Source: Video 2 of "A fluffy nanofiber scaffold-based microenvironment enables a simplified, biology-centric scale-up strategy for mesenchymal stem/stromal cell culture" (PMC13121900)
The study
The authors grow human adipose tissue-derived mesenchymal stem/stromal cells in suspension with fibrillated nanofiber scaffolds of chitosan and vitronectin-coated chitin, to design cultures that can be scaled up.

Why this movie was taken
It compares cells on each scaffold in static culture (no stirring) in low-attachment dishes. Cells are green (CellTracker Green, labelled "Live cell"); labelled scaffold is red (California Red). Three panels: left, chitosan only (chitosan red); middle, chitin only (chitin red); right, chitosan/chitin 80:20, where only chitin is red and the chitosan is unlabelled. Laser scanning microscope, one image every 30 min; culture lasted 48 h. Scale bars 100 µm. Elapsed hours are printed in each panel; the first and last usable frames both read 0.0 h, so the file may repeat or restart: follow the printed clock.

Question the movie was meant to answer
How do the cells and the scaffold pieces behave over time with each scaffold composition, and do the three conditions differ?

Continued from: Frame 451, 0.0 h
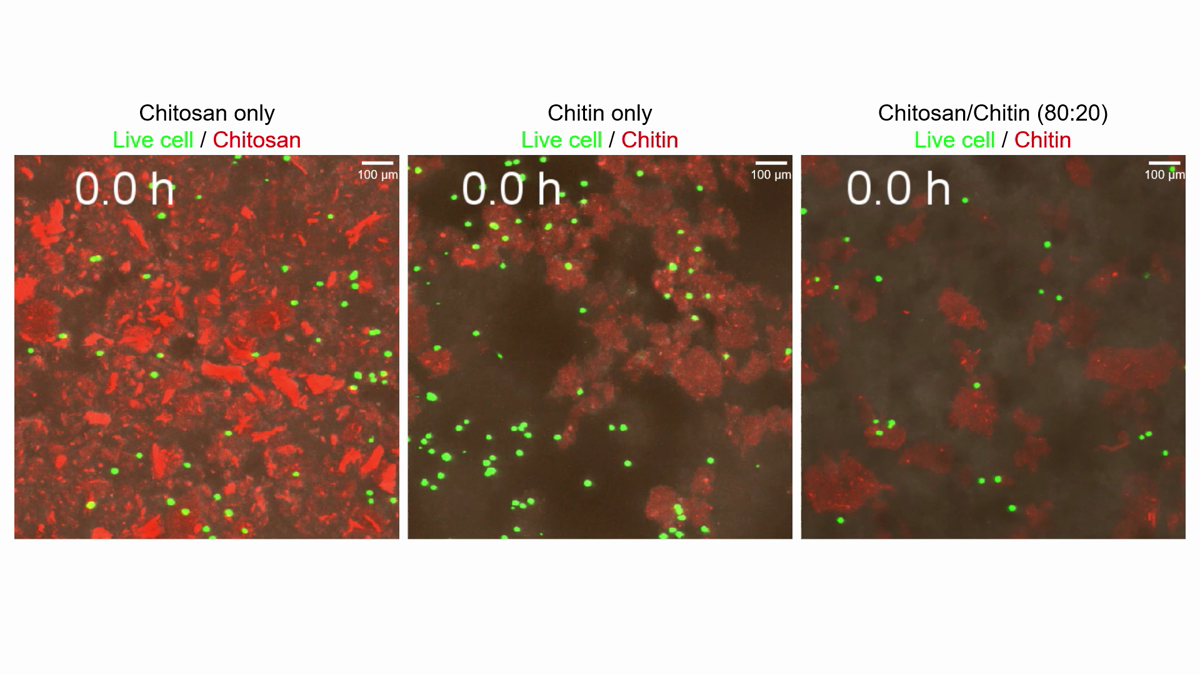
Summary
Stromal cells need anchorage, and in a low-attachment dish only scaffold or other cells can supply it. On vitronectin-coated chitin, round cells seeded at 0 h first collided and formed clumps (2–11 h), probably through cadherins, while fluid moved the unanchored ones. Clusters held on chitin sent arms through it by 14–19 h, and clumps reaching a floc opened into networks. Integrin grip on vitronectin probably took over from cell-cell tension. Two masses drew about 75 µm nearer by 24.5 h, bridged by 34.5 h and were moulded into rounded lobes by about 50 h, consistent with actomyosin traction. Later changes in outline largely follow focus, settling and shifts of the whole bed. On chitosan, most visible cells stayed round among nearly immobile flakes, although roughly a third changed place each half hour. In the mixture, chitin pieces held cells far better than the haze between them (about 94% against 49–58% keeping place per half hour at 4–24 h). Some held cells flattened, moved along the chitin and stretched, and one cell-bearing piece joined its neighbour at 44–48 h. CellTracker faded everywhere, so late survival cannot be judged.

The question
The movie answers this partly. The conditions clearly differ: chitin-only cells cluster, spread and join flocs into a composite (0, 11, 25 and 34.5 h), chitosan flakes hardly reorganise, and the mixture holds cells on its chitin and gathers it only locally and reversibly (44, 48, 60 and 64.5 h). Cell-driven gathering of chitin is likely but unproven here, because flocs with few visible cells also changed. The companion static movie at lower magnification supports it: the chitin bed shrinks to one dense mass by about 124 h, the 80:20 mixture gathers into many small aggregates, and chitosan stays dispersed far longer. The uniform bed shifts seen here after about 25 h could therefore include contraction centred outside the field; those at 6–11.5 h, before clear spreading, are less likely to. Each condition has one field, unequal cell numbers and no cell-free control. The clock reaches 72 h or more, beyond the stated 48 h, so late times need checking.

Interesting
First, chitin-only cells clump before they spread, and clumps then open on meeting a floc. In other work with mesenchymal stem cells, integrins and N-cadherin compete for the actin cytoskeleton (PMC11479646), which fits cell-cell adhesion delivering groups that matrix grip later disperses. I am moderately confident of the sequence, less of its cause. Blocking N-cadherin or αv integrins, or using uncoated chitin, would separate the two.

Second, within the mixture, holding and spreading follow the vitronectin-coated chitin and not the surrounding haze. A few cells per piece seem enough to spread and swing a small piece, so chitosan may limit gathering mainly by spacing the chitin pieces apart. Confidence is moderate for selective holding, low for the mechanism, which rests on one pair of pieces. Matched seeding densities, labelled chitosan and vitronectin staining would test this.

Third, chitosan holds many cells without visible spreading, suggesting that charge or trapping retains them without traction signalling. Adipose stem cells on chitosan substrates form spheroids elsewhere (PMC4497627), yet here only small clumps appear late, perhaps because dispersed flakes limit encounters. I am fairly sure of the roundness, unsure of their health. Staining for paxillin and nuclear YAP, with viability and EdU assays, would show whether retained cells signal, survive and divide.

